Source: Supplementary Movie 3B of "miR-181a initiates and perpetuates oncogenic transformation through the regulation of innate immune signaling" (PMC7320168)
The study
The authors stably overexpress miR-181a in patient-derived human fallopian tube secretory epithelial cells that are immortalised (hTERT, TP53 knockdown, mutant CDK4) but not transformed, and test what it does to growth, nuclei, cell division and the genome.

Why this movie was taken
It belongs to the live imaging of mitosis and cytokinesis. The cells are FT237 overexpressing mature miR-181a (pmiR-181a). Green is H2B-GFP, a histone fusion delivered by BacMam that labels chromatin; its brightness differs between cells. Grey is transmitted light, which looks like phase contrast, showing cell outlines. This is the merged view, in a single panel; Movie 3A is listed as the H2B-GFP view. Images were taken every 2 min on an inverted widefield microscope with an incubation chamber; the printed clock (h:min:s) runs from 0 to about 13 h 4 min. No scale bar is given. The frames do not mark which cell to follow.

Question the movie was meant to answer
How do the chromatin and the cell body behave before, during and after division in these cells?

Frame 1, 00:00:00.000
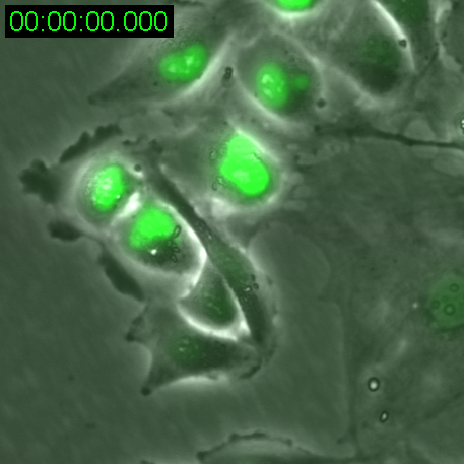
These are fallopian tube secretory epithelial cells growing as a loose, motile patch. hTERT maintains their telomeres, mutant CDK4 (typically an INK4-resistant form) favours passage through G1, and TP53 knockdown weakens the arrest that normally stops cells after a faulty division. In a normal division, chromatin condenses, the cell rounds up, sister chromatids separate on the spindle, and an actomyosin ring cleaves the cytoplasm before abscission gives two cells with one nucleus each. The experiment asks whether cells overexpressing miR-181a complete this sequence, with H2B-GFP reporting the chromatin and transmitted light the cell body.

One division has already left its mark. The two bright cells sharing a border at the free edge are probably sisters, because in the H2B-only view of this field (Movie 3A) a thin, beaded chromatin strand rises from the lower nucleus toward a short spike on the upper one. A chromatin bridge of this kind forms when a chromosome is pulled toward both poles, or sister DNA fails to separate, and the furrow closes around it.

Other nuclei are abnormal too. One in the upper group has a smaller H2B-positive body beside it, consistent with a micronucleus or nuclear bud; its neighbour's nucleus looks lobed, and so does the brightest nucleus in the middle of the patch. No cell shows a metaphase plate or separating chromatid sets. Brightness differs greatly between nuclei, probably reflecting uneven BacMam uptake more than DNA content. Dark ruffles along the free edge suggest active protrusion.

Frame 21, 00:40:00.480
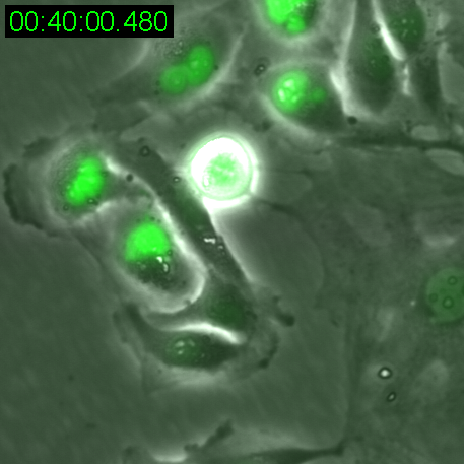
The brightest H2B cell, in the middle of the patch, has probably entered mitosis. It was spread at the start, visibly rounding by 14 min, and is now a nearly spherical, strongly refractile cell. In other cells, CDK1 activity drives such rounding by loosening focal adhesions while RhoA-driven cortical actomyosin tension and osmotic pressure inflate the cell, making room for a spindle. Its H2B, multilobed at the start, had gathered into one compact mass by about 0:14-0:30, consistent with condensation and prometaphase or metaphase, although saturation hides any plate. Dying cells round too, but neither blebbing nor chromatin fragmentation is evident. This cell may already have been in G2 or prophase at the start.

At the free edge, the two bright sisters move apart and their chromatin bridge parts. The H2B strand thins between the two nuclei and is last traceable across the gap at about 0:20; by 0:26 a curved stub stays attached to the lower nucleus. Traction from the separating cells probably broke it, although a nuclease could have weakened it first.

Elsewhere, the small H2B body beside its main nucleus persists, so it is no fleeting bulge. The neighbour's chromatin now reads as two lobes, either one bilobed nucleus or two touching nuclei.

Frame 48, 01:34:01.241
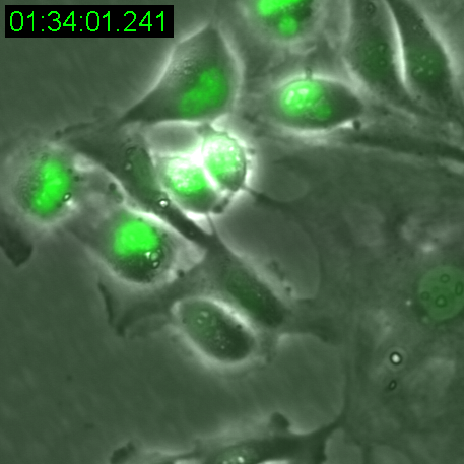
The rounded cell has passed anaphase and cleaved, confirming that it was in mitosis rather than dying. It stayed spherical with one central H2B mass through 1:16, the mass elongated at 1:20, and two masses lay either side of a furrow by 1:22-1:24. This fits the spindle checkpoint holding the cell until its chromosomes attach, after which APC/C triggers chromatid separation and RhoA drives the contractile ring. Rounding to cleavage took roughly an hour, and without a matched control that duration cannot be tied to miR-181a.

By 1:34 both daughters are flattening and ruffling as they probably rebuild adhesions and decondense chromatin. In the H2B-only view their chromatin is re-forming unevenly: lobes already protrude from each mass, so some chromosomes may not have joined the main sets. H2B signal does not fall to background between the masses, which could be glare or a chromatin bridge. The bright line between the cells marks their border, not abscission.

The lobed neighbour's chromatin became one elongated mass, favouring a single deformable nucleus. By 1:34 its H2B is mottled and contracting, which suggests prophase condensation.

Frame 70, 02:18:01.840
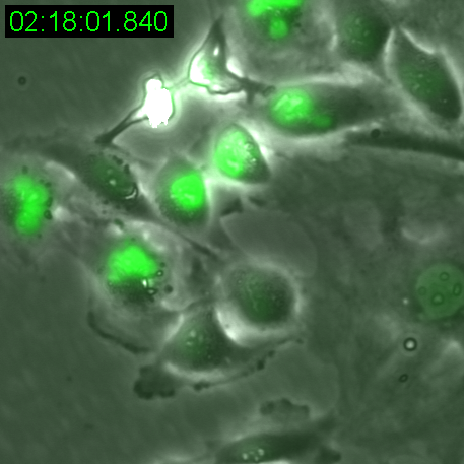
The lobed neighbour at the patch's upper free edge is dividing. Its mottled H2B collapsed into a compact, bright mass between 1:42 and 1:50, while the body still kept long processes; the cell rounded fully only at about 2:10. Within 8 min it became two refractile pieces joined by a thin strand. The shrunken outline could pass for apoptosis, but in the H2B-only view the mass elongates at 2:12 and becomes two compact sets by 2:14, as expected of anaphase rather than fragmentation. No H2B thread is resolved between these sets, so the strand in transmitted light is probably an intercellular bridge or retraction fibre.

The first daughters have flattened, lost most of their halo and moved slightly apart. As their nuclei part, a thin H2B strand becomes resolvable between them at about 2:10-2:18, so they are probably joined by a chromatin bridge. In other human cells, chromatin trapped in the midzone delays abscission through Aurora B [PMC8699595]. Two smaller H2B bodies lie beside the upper daughter's main nucleus and a faint one beside the lower daughter's, so missegregation has probably marked both. In the upper group, the side body persists on a narrow H2B neck, which favours a nuclear bud over a separate micronucleus.

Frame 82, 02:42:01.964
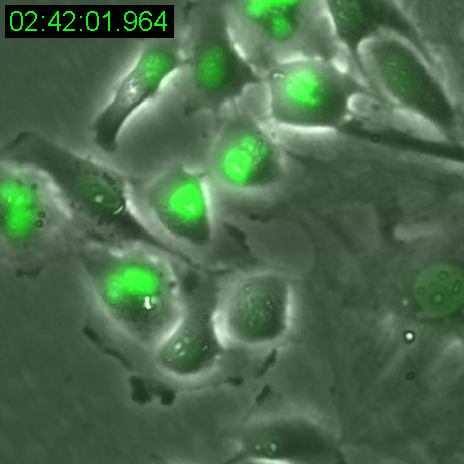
The upper-edge division has given two re-spreading cells, each with one broad H2B nucleus. One daughter is already flat by 2:22-2:26, while its sister stays strongly refractile until about 2:26 and elongates by 2:30. As CDK1 activity falls, cells typically relax cortical tension and rebuild adhesions while chromatin decondenses, matching the broader, dimmer nuclei here. Neither a lagging body nor an H2B strand is resolved between them, although small fragments could be missed, and abscission is unproven.

A third cell is condensing its chromatin: the upper-group cell whose nucleus carried a side body. By 2:34-2:38 its H2B is clumped in the main nucleus and the side body together, and by 2:42 the body has drawn into the main mass while the cell shortens. Condensing in step fits a nuclear bud or a micronucleus still receiving mitotic signals.

The first pair remains two cells still joined by the fine H2B strand, and the lower nucleus is drawn to a point where the strand leaves it. The upper daughter keeps two smaller H2B bodies beside its main nucleus, probably missegregated chromosomes in separate envelopes. At the free edge, the older bridge's stub is stretching thin away from the lower bright nucleus.

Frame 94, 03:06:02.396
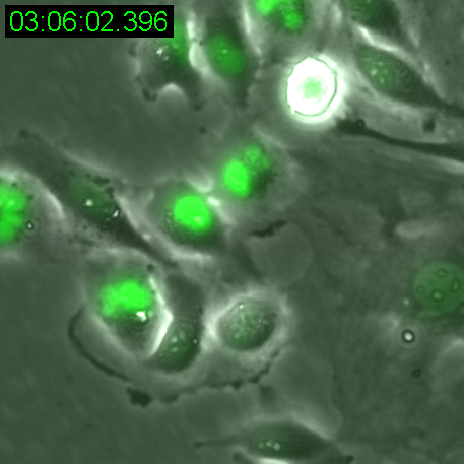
The cell that drew its nuclear side body back into its main chromatin is now rounded in mitosis and apparently starting anaphase. Its clumped H2B was compact by 2:42 and formed a short bar by 2:46-2:50 that then turned within the cell, consistent with a metaphase plate and a rotating spindle. The margins drew in from about 2:46, and by 3:06 the cell is a highly refractile, slightly elongated sphere whose H2B mass is pinching in the middle. Condensation before full rounding fits prophase followed by adhesion loss and rising cortical tension. No separate side body remains, so its chromatin probably joined the plate.

In the first pair, the two smaller H2B bodies persist as that cell spreads a thin lamella, so they are not a brief reassembly stage. A fine H2B strand with small beads still runs from the lower daughter's nucleus to its sister's, through the bright zone of contact. Such a bridge would probably keep the cytoplasmic canal open and delay abscission.

In the upper group, one daughter of the second division retracts its long process and forms a broader, ruffled front.

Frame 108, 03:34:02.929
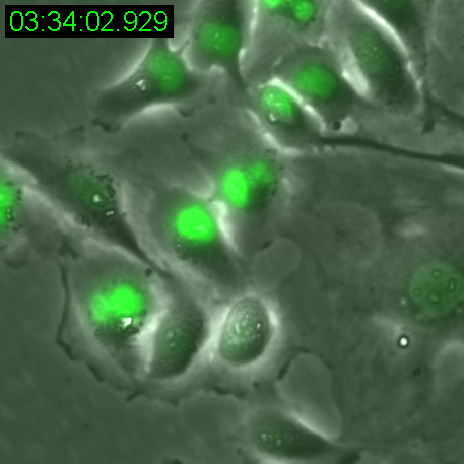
The third cell has divided. Its H2B separated into two sets at 3:06-3:08 and by 3:10 a furrow had split the body into two refractile lobes, so chromatid separation and ring constriction fell within minutes. No chromatin strand or lagging body is resolved between the sets, and neither daughter has regained the side body that its mother carried. Both daughters pushed out irregular margins by 3:16 and were mostly flat by 3:24-3:30, as expected when CDK1 activity falls, cortical tension relaxes and adhesions re-form. Each now holds one main H2B nucleus, one broad and even, the other narrower and more textured. That difference could reflect slower decondensation or cell thickness; unequal segregation cannot be judged. The bright line between them marks a border, not abscission.

Marked rounding to cleavage took about 25 min, against roughly an hour in the first cell, so mitotic timing varies here even with miR-181a overexpressed.

The first pair stays divided but tethered: the fine H2B strand between their nuclei persists well into interphase, as do one daughter's two extra H2B bodies. In the lower group, a dim-H2B cell has become more compact and refractile, perhaps an early sign of rounding, though condensation is not evident.

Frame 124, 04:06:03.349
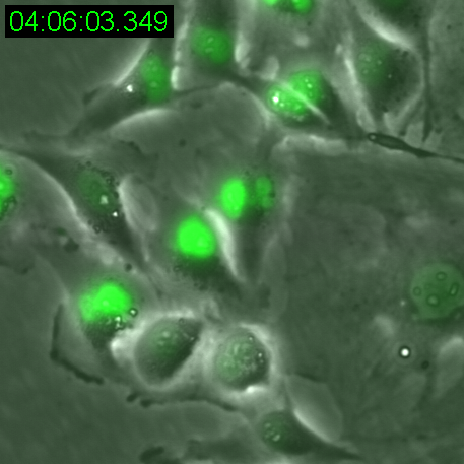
The most recently divided pair, which had spread as two flat cells, has drawn back together. From about 3:56 both H2B nuclei sit within what looks like one shared oval outline, with the bright line running between or across them. Furrow regression could do this, but the H2B-only view keeps two distinct nuclei touching along a sharp boundary, and the line persists, so sisters pressing together or overlapping is the better reading. Membrane fusion cannot be excluded yet.

In the first pair, the chromatin bridge persists: a fine, beaded H2B strand links the two nuclei, about half a nuclear diameter apart. In other human cells such bridges can hold abscission back for several hours and, when the canal is unstable, end in furrow regression or breakage [PMC8699595]. One daughter's two smaller H2B bodies have separated from its main nucleus by a visible gap. This favours separate chromatin bodies, probably large micronuclei, over one folded nucleus, although a thin connection could be too dim to see.

The lower dim-H2B cell has not entered mitosis. It and its neighbour stay compact, but their H2B remains broad and diffuse, so contraction or weak adhesion now explains the earlier hint of rounding better.

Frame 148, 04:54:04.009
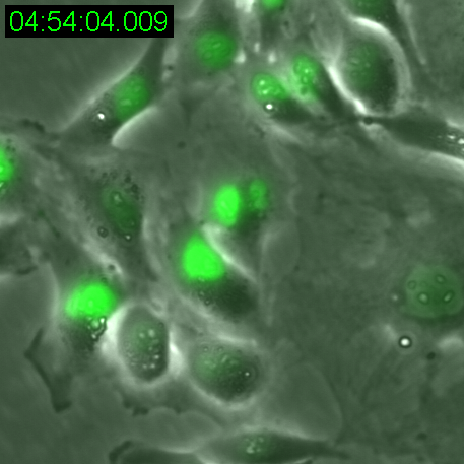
The most recently divided pair has separated again, so furrow regression now looks unlikely. Their two H2B nuclei shared one oval outline until about 4:30, then parted from 4:38, and by 4:54 each lies in its own narrow cell body with a clear border between them. The earlier merging was probably overlap or close pressing between sisters. A thin midbody bridge could still join them, so the furrow has held but abscission remains unproven. Both nuclei show rounded internal texture and no condensation, consistent with interphase.

In the first pair, the chromatin bridge is now pulling on the nuclei. The lower daughter's nucleus has been drawn from a rounded shape at 4:06 into a cone whose tip continues as the fine H2B strand to its sister. Tension carried by the bridge and the nuclear lamina would explain this. The detached H2B bodies travel with the upper daughter's main nucleus and keep their gap, consistent with stable micronuclei.

Of the two compact lower cells, one is spreading and losing its halo while the other stays refractile. Both keep diffuse H2B, which supports contraction or weak adhesion over mitosis. An upper dim-H2B cell has likewise become oval and refractile without visible condensation, so impending division is only a possibility.

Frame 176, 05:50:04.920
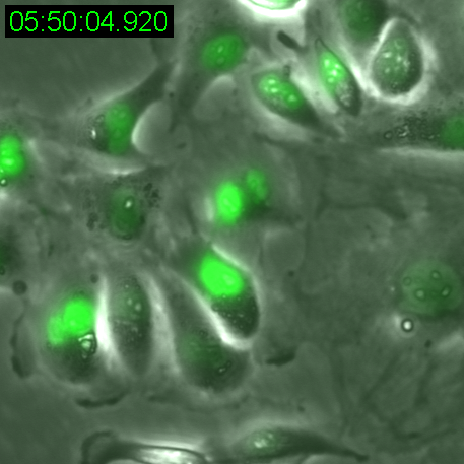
No tracked cell enters or completes division here; the first pair's chromatin bridge is lengthening instead. In the H2B-only view the strand runs from the pointed tip of the lower daughter's nucleus to its sister's, and from 4:54 to 5:50 the gap it spans grows to nearly one nuclear diameter as the cells move apart. The furrow completed hours ago, yet the two nuclei remain physically joined. A small H2B dot also lies beside the lower nucleus, so both daughters carry extra chromatin.

In the brightest cell at the left of the lower group, the main mass and smaller, dimmer lobe are distinct again from about 5:22. The lobe was already visible between 2:42 and 4:28 and was hidden when the nucleus turned, so rotation explains its return better than fresh herniation. This nucleus once carried a chromatin bridge, and a small H2B body beside it may be another relic of that division.

The most recent pair are now separate, spindle-shaped cells, each with one nucleus and no visible bridge, which strengthens the case for two independent daughters. Both compact lower cells have elongated with diffuse H2B, confirming that their contraction was not mitotic. The upper refractile cell also shows no condensation.

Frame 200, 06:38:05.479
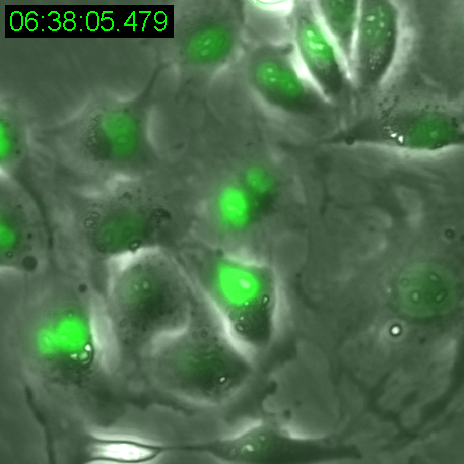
No tracked cell divides here. The clearest cell-body change is interphase spreading in a dim-H2B cell of the lower group, one of the two that had been compact and then elongated. From about 6:06 its narrow body broadens, and by 6:22 it has a wide, rounded front pressed against the granular cell above. Its nucleus shifts toward that front, while the margin facing its lower neighbour curves inward. Rac-driven actin protrusion with renewed adhesion probably widens the cell. Its H2B stays diffuse around visible nucleoli, so this is not mitosis. The granular cell's nucleus turns and elongates along the contact, perhaps under pressure from the advancing cell.

The first pair's nuclei are still tied by the fine H2B strand, now spanning close to one nuclear diameter, and the lower nucleus keeps a tip that points along it. The upper daughter's largest extra H2B body looks rounded and textured, so an unequal small second nucleus fits as well as a large micronucleus. The upper refractile cell becomes spindle-shaped by 6:14 without condensing its chromatin, so its earlier rounding did not lead to division. The lower-left nucleus keeps its side lobe, suggesting a lasting irregularity.

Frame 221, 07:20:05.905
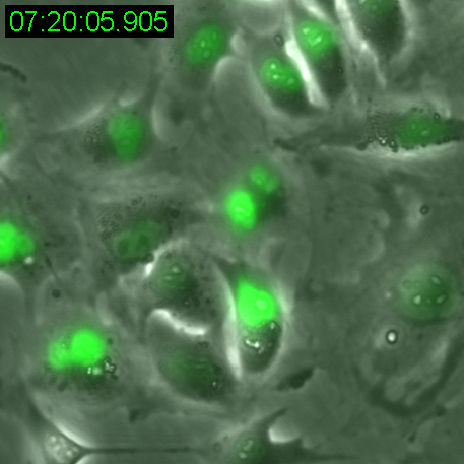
The first pair's chromatin bridge is being stretched thin as the sisters migrate apart. In the H2B-only view the gap between their nuclei has grown from just under to clearly more than one nuclear diameter since 6:38, and the strand has dimmed in its middle, as expected if a fixed length of chromatin is drawn out. The upper daughter's main nucleus and smaller H2B bodies move together.

No tracked cell divides, and the lower group rearranges its contacts. The dim-H2B cell that had spread now draws its left flank inward and shifts toward the lower first-pair daughter, while keeping a ruffled edge against the granular cell. Its lower neighbour fills the inward curve with a rounded front, and their border sharpens from about 6:44. Actin protrusion in one cell and rear contraction in the other could produce this. Both keep diffuse H2B, so this is interphase movement.

At the patch's lower edge, a refractile spindle-shaped cell flattens into a triangular body between 6:38 and 7:00, keeping a long process. Renewed adhesion fits, but without clear H2B its cycle stage is unknown. The lower-left nucleus keeps its side lobe. A bright cell entering at the left edge also carries a smaller H2B lobe of unknown origin.

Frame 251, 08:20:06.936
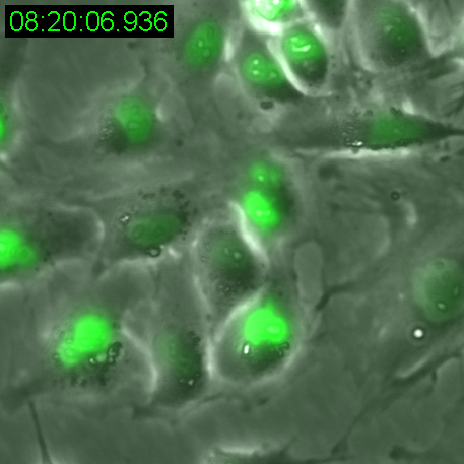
The dim-H2B cell migrates into the space between the two tethered sisters. It detaches from the granular cell and wedges between the lower first-pair daughter and the upper one with extra H2B bodies, reaching the latter's border by about 8:10. Front protrusion with rear release would explain this. The sisters' nuclei are now almost two nuclear diameters apart, and the H2B strand between them, faint and beaded, passes along the flank of the dim nucleus. The lower nucleus is indented opposite a spike that points along the strand, so the bridge still seems to carry tension.

The dim cell's former lower neighbour narrows, while the lower daughter broadens from a spindle to an oval. Nucleoli or diffuse H2B remain visible in the dim cells, so they are in interphase. In the upper daughter, the smaller chromatin bodies follow the main nucleus, although their gap has narrowed. Nucleolus-like spots favour a small second nucleus, but do not prove it.

At the upper edge, a compact, highly refractile cell comes more fully into view from about 8:00, its bright H2B split into several clustered bodies. Its neighbour shortens to an oval without clear condensation. Mitotic rounding, or contraction of a cell with a fragmented or multilobed nucleus, both fit the edge cell.

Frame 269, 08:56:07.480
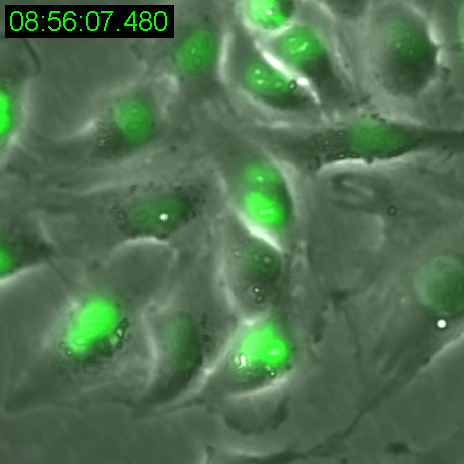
The chromatin bridge between the first-pair sisters parts. The H2B strand is still traceable end to end at 8:26, fades to separate beads and threads from about 8:30, and by 8:56 only tapering stubs point from the two nuclei, though a connection too thin to see cannot be ruled out. The lower daughter switches at the same time to directed spreading: from about 8:38 a thin, ruffled lamella widens beyond its free margin, and the gap between the nuclei passes two nuclear diameters. Rac- and Arp2/3-driven protrusion probably pulled the bridge to failure. In other human cells, bridge breakage needs actomyosin force [PMC7347108] and correlates with elongation [PMC8699595]. TREX1 may also weaken bridges, though its role is disputed [PMC8160109]. The dim cell between the sisters could have sheared the strand. Breakage would leave damaged chromosome ends in both daughters.

In the upper daughter the large and small H2B bodies lie close together, all with nucleolus-like spots. This favours unequal nuclei, although a joined lobe is not excluded.

The oval neighbour in the upper group re-elongates. The compact edge cell loses some halo while its H2B stays in several unequal bodies, making contraction of a cell with an abnormal nucleus likelier than mitosis. A refractile cell at the right margin is too cropped to stage.

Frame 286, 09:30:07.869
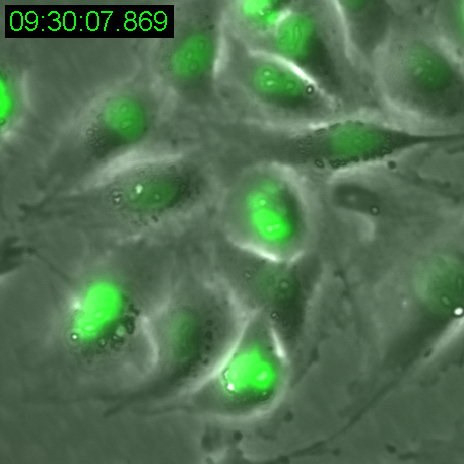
The lower first-pair daughter turns its protrusion into movement now that its bridge has parted. The ruffled fan beyond its free edge fades between about 9:02 and 9:12 while the body and lobed nucleus move toward it. By 9:30 the rear has narrowed to a point between two dim cells, and the H2B stub on its nucleus runs into that point, so the tail may be a remnant of the stretched bridge as well as a trailing edge. A shorter stub still hangs from the upper sister's nucleus. New front adhesions and myosin-driven rear contraction probably pull the cell forward, though part of the fan may simply have retracted. The dim cell behind it shifts the same way and spreads along its flank. The other dim neighbour, narrow earlier, broadens toward the gap; its diffuse H2B fits interphase spreading rather than division.

The upper daughter changes from a narrow body to a broad, haloed oval, most clearly after 9:12. Its unequal H2B bodies stay pressed together and keep nucleolus-like spots, so contraction or release from crowding, perhaps including release from its sister, fits better than mitotic rounding, although early G2 or prophase changes cannot be excluded. Their overlap still leaves separate unequal nuclei or one lobed nucleus possible.

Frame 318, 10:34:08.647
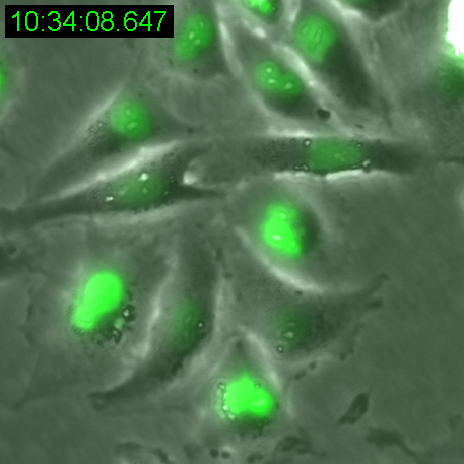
The fastest change is at the right margin, where a spread, dim-H2B cell abruptly rounds. It still holds its long process at 10:12; from 10:14 its edges draw in, by 10:18 it is a bright, refractile body trailing retraction fibres, with its H2B shrunk and brightened, and by 10:24 it is almost out of view, leaving bare substrate. Continuity through these frames shows that the refractile body is the same cell. Sudden adhesion loss with actomyosin contraction fits. Collapse within about 8 min is faster than the roundings seen earlier, but mitotic entry, detachment and death cannot be told apart once it leaves. Another refractile cell enters at the upper right, also unstageable.

The dim cell beside the lower bright cell moves outward and opens a broad ruffled front by 10:12, before its neighbour leaves, so the vacated space did not trigger this. The lower bright cell keeps advancing, its nucleus still lobed.

The first-pair daughter with extra chromatin loses its halo and flattens without condensing, making contraction the better reading of its oval phase. Its bridge stub has all but retracted. Its H2B bodies now overlap as one elongated mass, while the lower-left nucleus shows its side lobe behind a sharper constriction.

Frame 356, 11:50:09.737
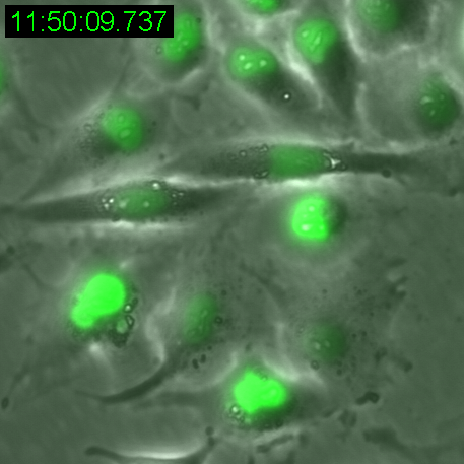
No tracked cell divides here; neighbours in the middle of the patch slide past one another and align. The two granular, dim-H2B spindle cells first meet at a blunt front beside a refractile spot. The one nearer the right margin then shifts inward and narrows its front to a taper, so that by 11:38 the two lie nearly parallel. Contact repulsion steering protrusion along a shared axis is likely, with myosin-driven rear contraction helping. Both nuclei stay diffuse.

The first-pair daughter with extra chromatin flattens further, and its bright lower border fades by about 11:24. Its H2B becomes a compact, notched mass with bright spots but no mitotic rounding. Overlap or reshaping could hide two bodies, so they need not have fused.

The lower bright cell has largely stalled and spreads sideways, suggesting loss of a single dominant front; it and the lower-left cell keep lobed nuclei.

At the right margin the refractile body leaves view by 11:24, its fate unknown. The dim nucleus nearby was already present at 10:34, so its now well-spread cell does not show that the refractile body re-spread.

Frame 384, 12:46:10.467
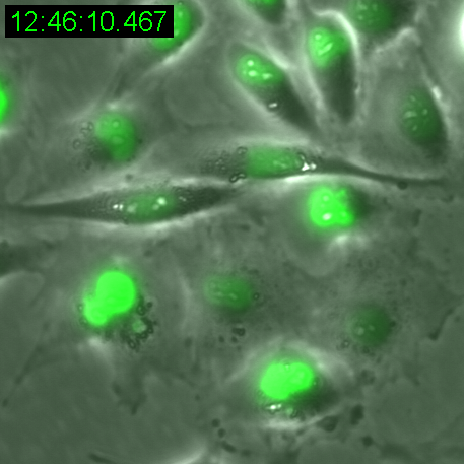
No tracked cell divides here; the dim-H2B cell between the two lobed-nucleus cells instead loses its rear and changes its polarity. Its thick trailing process shortens by 12:00 and is essentially gone by 12:18, probably through adhesion release and myosin contraction. Its nucleus shifts the way the tail retracted and turns from upright to nearly perpendicular by 12:46, with most of the turn following the tail's loss. Actin cables or dynein-pulled microtubules acting through the LINC complex could rotate it as the body spreads. Its H2B stays diffuse.

The lower bright cell ends its stall, losing its side process and drawing into a haloed oval as it moves toward the right-hand dim cell. Its nucleus remains lobed, without condensation.

In the first-pair daughter with extra chromatin, the notch deepens into distinct lobes from about 12:28. This supports reshaping or overlap over fusion, but does not separate one lobed nucleus from two. A new lamella beside it suggests renewed migration.

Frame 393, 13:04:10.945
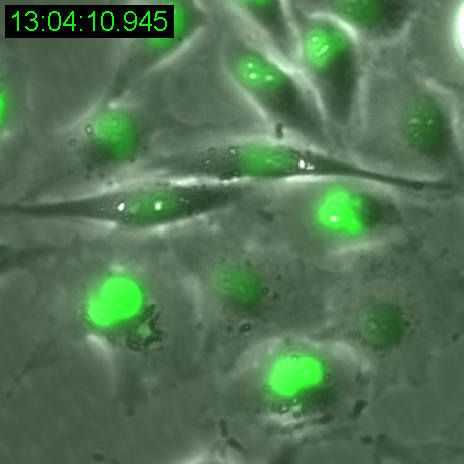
No tracked cell divides before the recording ends; several cells of the lower group instead shift steadily in the same general direction. The first-pair daughter with extra chromatin advances fastest: its nuclear mass moves toward the right margin while dark cytoplasm extends ahead, so the new lamella does lead to migration. Actin protrusion with rear release probably drives this, and contact guidance could align its neighbours. Its H2B stays lobed without condensing.

The lower bright cell, its sister, broadens as it advances, making its oval phase contraction rather than mitotic rounding; two small H2B bodies still lie beside its lobed nucleus. The lower-left nucleus shows a shallower notch, fitting deformation or rotation, and keeps a small separate H2B body. The dim nucleus between them tilts again while moving, so its turn had not settled.

Overall, three divisions produced paired cells by about 3:10, with no confirmed furrow regression. The first left its daughters joined by a chromatin bridge for at least six hours, until about 8:30-8:56, and both with extra chromatin bodies or lobes; the other two showed no bridge. Another bright pair had already begun the movie with a bridge, which parted within half an hour. Without a matched control none of this can be assigned to miR-181a.

